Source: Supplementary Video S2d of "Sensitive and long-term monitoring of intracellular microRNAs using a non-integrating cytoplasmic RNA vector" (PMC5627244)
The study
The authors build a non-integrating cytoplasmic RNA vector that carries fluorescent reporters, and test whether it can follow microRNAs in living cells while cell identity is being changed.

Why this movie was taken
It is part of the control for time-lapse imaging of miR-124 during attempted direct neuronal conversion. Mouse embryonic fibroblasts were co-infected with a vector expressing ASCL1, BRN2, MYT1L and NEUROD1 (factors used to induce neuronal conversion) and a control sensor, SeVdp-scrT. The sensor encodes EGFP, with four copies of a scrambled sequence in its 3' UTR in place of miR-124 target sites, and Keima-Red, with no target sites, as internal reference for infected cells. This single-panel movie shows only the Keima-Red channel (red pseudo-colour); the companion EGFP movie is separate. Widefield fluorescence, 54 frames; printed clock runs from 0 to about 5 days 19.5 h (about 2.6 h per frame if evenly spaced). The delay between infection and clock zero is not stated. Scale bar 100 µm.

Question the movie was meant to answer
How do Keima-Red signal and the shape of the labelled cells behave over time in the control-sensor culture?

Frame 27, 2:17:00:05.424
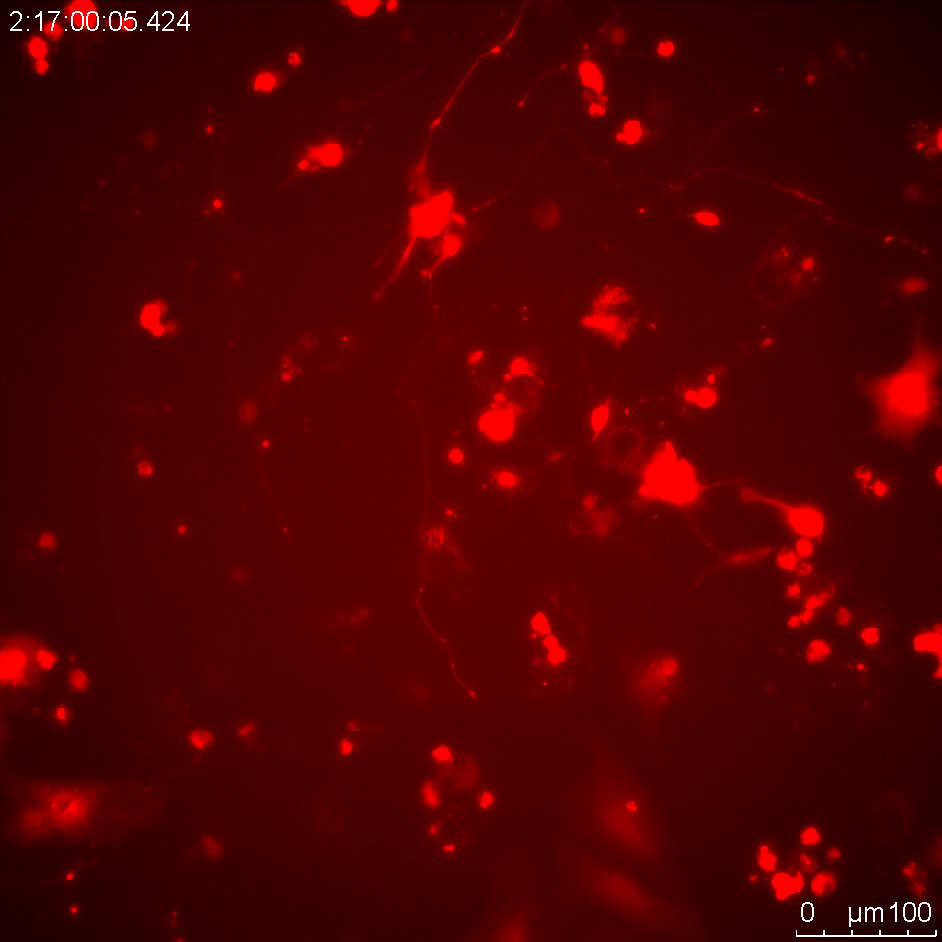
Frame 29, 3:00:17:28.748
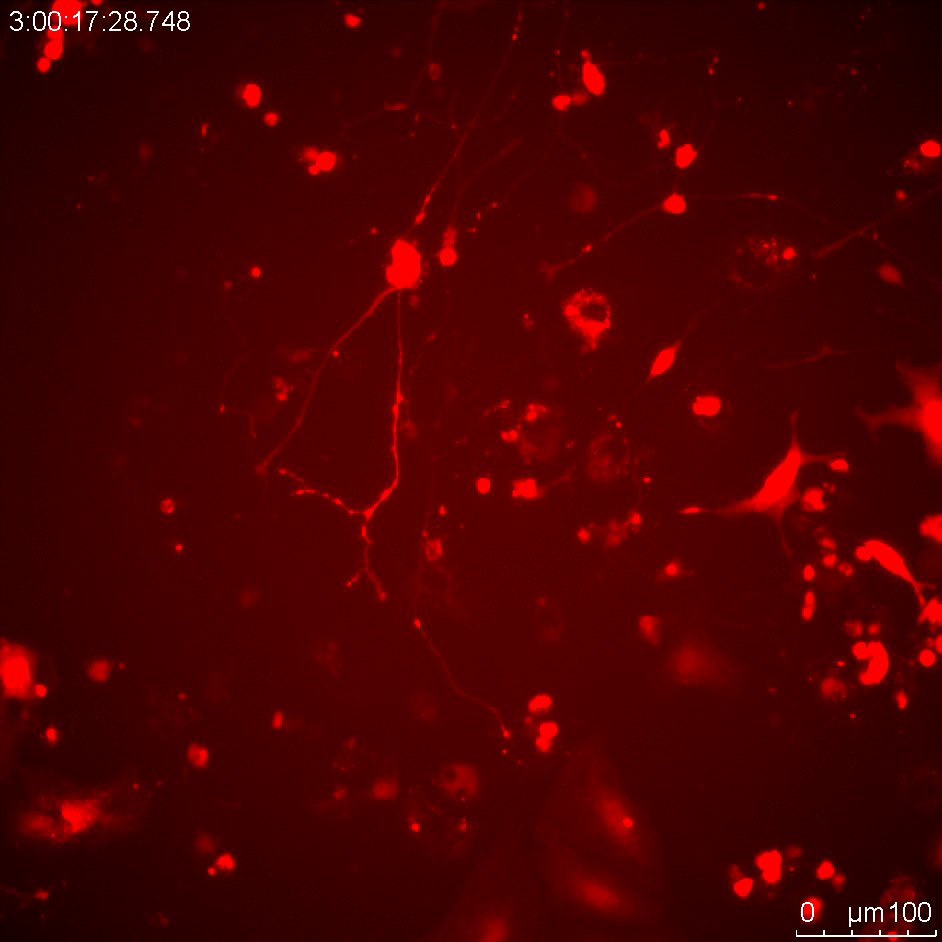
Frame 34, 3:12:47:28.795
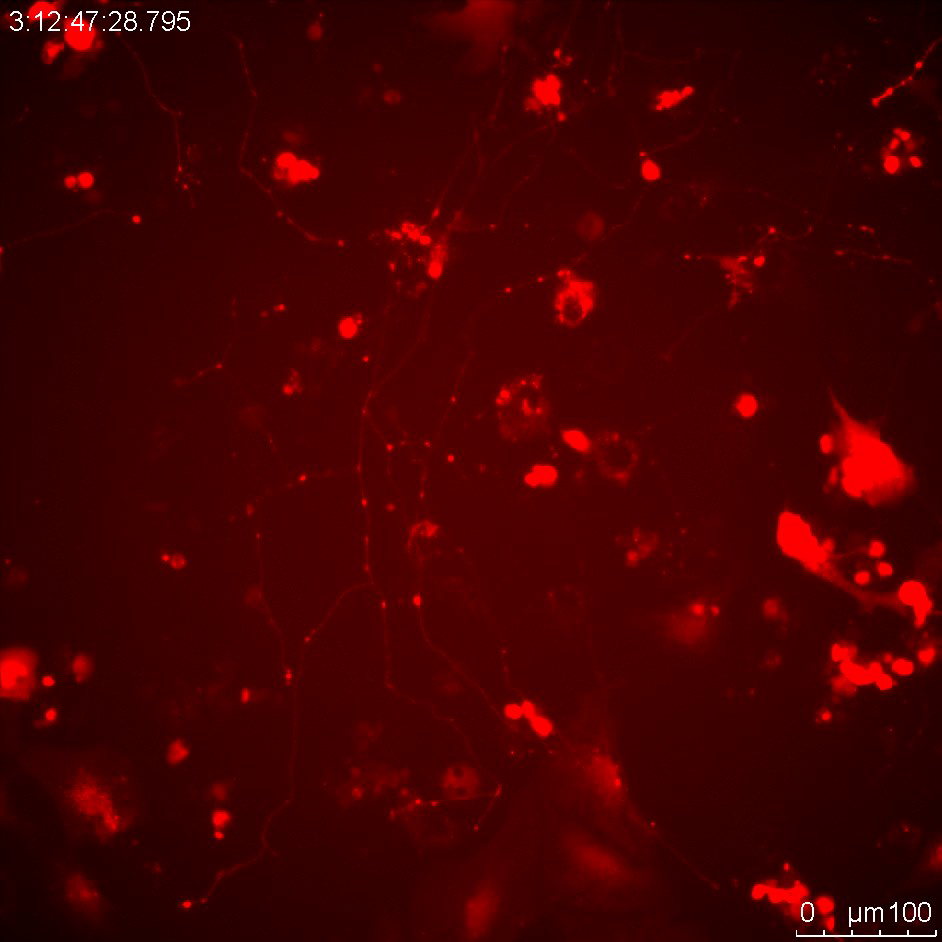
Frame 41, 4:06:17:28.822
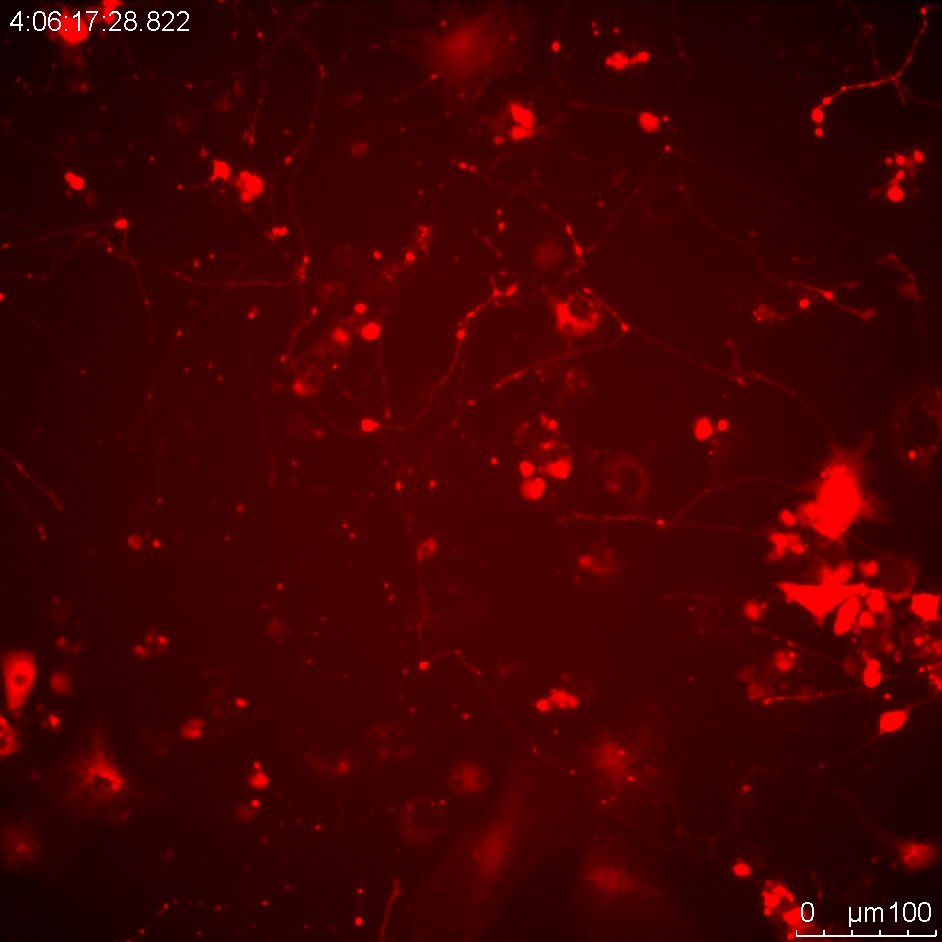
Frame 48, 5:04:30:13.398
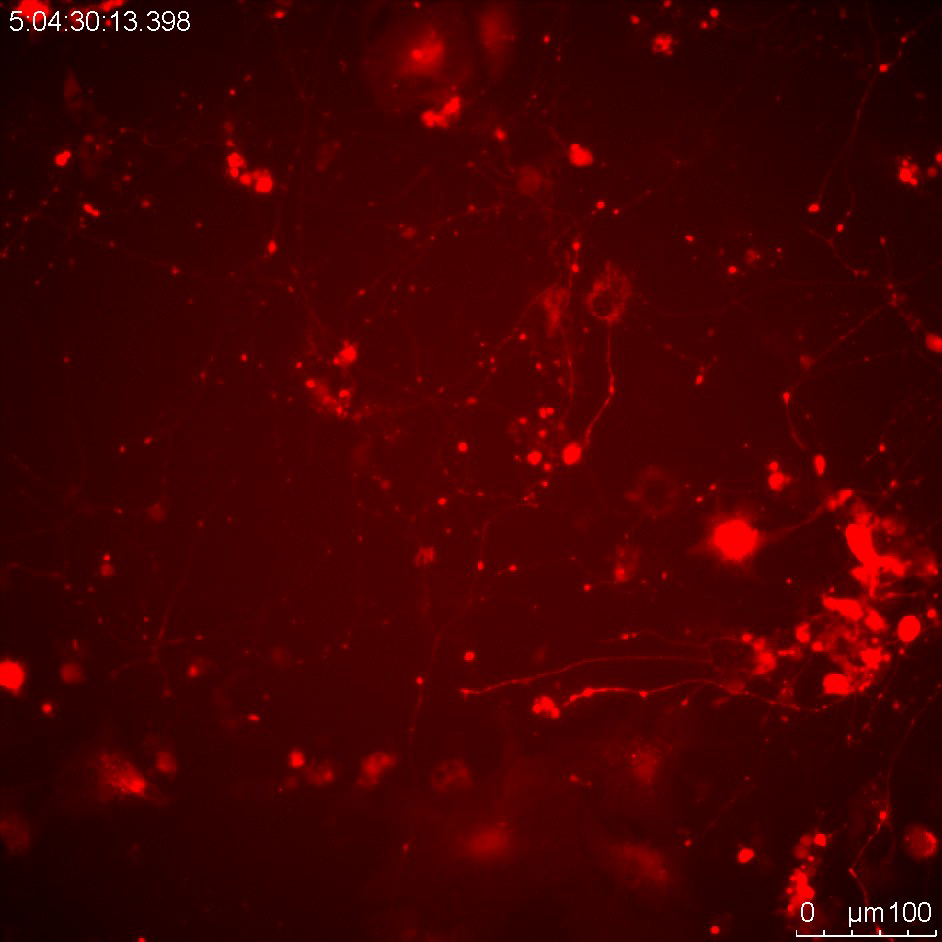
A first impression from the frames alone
A granular Keima-Red ring persists for almost three days, becomes thinner and smoother, and shifts position as a unit. Seen: a bright lobed cell becomes ragged by frame 27 and a granular ring around a dark centre by frame 28. It keeps that form to the end, thins into a smoother annulus from about frame 47, and moves tens of micrometres without breaking up. Other labelled bodies here become scattered fragments instead. The notes record almost no EGFP in it in the companion movie. Known: Keima resists degradation in acidic compartments. Inference: this may be a living cell with Keima-Red in perinuclear acidic compartments, either a phagocyte that took up corpses or a cell that shut off the vector and kept old protein. The long survival and coherent movement weaken the earlier reading of a dying cell. Passive drift of a corpse held by fibres remains possible.

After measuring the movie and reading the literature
Moving red-granule ring, perhaps swallowed cell remains
In one culture being turned into neurons, a ring of red granules around a dark, nucleus-sized centre moves about for roughly four days with almost no green signal; it may be a cell that swallowed dying labelled neighbours, but neither swallowing nor survival was tested.

No test of acidity, lysosomes, nucleus or viability is possible here, so swallowing and survival are inferences from one tracked ring.

The ring is real, but its history was misread. The lobed, EGFP-faint body and the granular ring are separate objects. The ring is recognisable to the right by about frame 18, meets the lobed body at frame 24 and leaves it at frames 45-47. Their separation goes from 87 px to 15-36 px and back to 67 px. The ring therefore lasts nearer four days than three, if the early object is the same one. Some of the 'thinning' is the pair coming apart. The ring dims, but relative graininess rises.

A dark centre is detected in 28 of 32 measured frames. Other objects sometimes pass the same test (1-6 of 30-53 per frame), though rarely as strongly.

The ring's displayed GFP/KR is 0.07-0.12 in 13 of 13 frames, against field medians of 0.38-0.53. A second ring in this field (9 of 9 frames) and one measured ring in the miR-124 sensor culture (4 of 4 frames) are also EGFP-poor. This colour is not unique: 6-12 of 26-43 compact bodies per frame are just as red-only. Colour alone therefore cannot distinguish an eater from a corpse.

Nor does late movement show life. The ring outran 99% of 132 tracked spots over frames 47-54, but between frames 47 and 52 it and the lobed body moved largely together. Approach and separation between the two bodies is better evidence, though not proof.

Corpse uptake remains my favoured cause at 0.5. A labelled body breaks up nearby in frames 8-12 with patchy EGFP and persistent KR, and the ring appears close by. The red-only share rises unevenly, and the 2.5 h interval hides any hand-over. Keima survives acidic compartments where GFP fades, and fibroblasts can engulf apoptotic cells. A cell keeping its own Keima after losing the vector is the main rival (0.22); a passively moved dead cell is next (0.13).

The source paper does not discuss these objects. Fig. 2d's control merge shows red or orange objects without comment. The nearest opened paper uses a prey-made reporter inside phagocytes by design. What is left is a possible new setting and a modest caution about reading red-high, green-low objects as microRNA-positive. Keima pH ratio with LAMP1, nuclear and death dyes, and mixing labelled dying with unlabelled cells, would decide.

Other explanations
1. Once-infected cell that lost or silenced the vector and kept its own Keima in lysosomes: 0.22. FOR: same colour and granules. AGAINST: ring already EGFP-poor when first clear, beside corpses; its earlier history is ambiguous.
2. Dead or dying cell moved by fibres or neighbours: 0.13. FOR: red-only compact bodies are common; f47-52 motion is largely shared with the lobed body; hole undetected in 4 of 32 frames. AGAINST: approach and separation relative to that body; about 4 days without dispersal.
3. Live infected cell with aggregated Keima and low EGFP: 0.09. FOR: Keima can aggregate. AGAINST: both reporters share one genome; ratio low in 13 of 13 frames.
4. Autofluorescence or filter bleed: 0.05. More possible for the faint S2b rings than for the bright main ring.
5. Imaging artefact: 0.01. Channels register to about 1 px.
Division at f44-47 was considered: the two bodies differed in EGFP before f24 and after f47, which favours two cells.

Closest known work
Nearest: PMC11024195 (opened; abstract and one passage): epHero, a genetic reporter made by the prey cell to follow acidification after efferocytosis. Same: prey-made fluorescent protein read in the eater. Differs: purpose-built ratiometric probe. Left as new: only a possible occurrence with free Keima plus EGFP in Sendai-vector neuronal conversion.
PMC7279612 (opened, passages): Keima is acid-stable and protease-resistant, GFP diminishes in lysosomes; uses mouse embryonic fibroblasts. Differs: self-digestion, not uptake.
PMC5712531 (opened, passages): review; fibroblasts and other non-professional phagocytes engulf apoptotic cells. Differs: Drosophila ovary focus.
PMC11524473 (opened, passages): zebrafish microglia tracked with ingested debris.
PMC10624656 (abstract only): lysosomal autofluorescence can mimic engulfed cargo.

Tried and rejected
Nearest-neighbour debris linking lost 85 of 91 spots; replaced by template tracking, itself noisy. Automatic measurement of S2b ring A failed. The one-cell history was rejected on two-channel data. Three arguments in my first version were weakened by a check: late motion as a sign of life, an always intact rotating hole, and red-only colour as evidence of uptake. Cell division disfavoured.

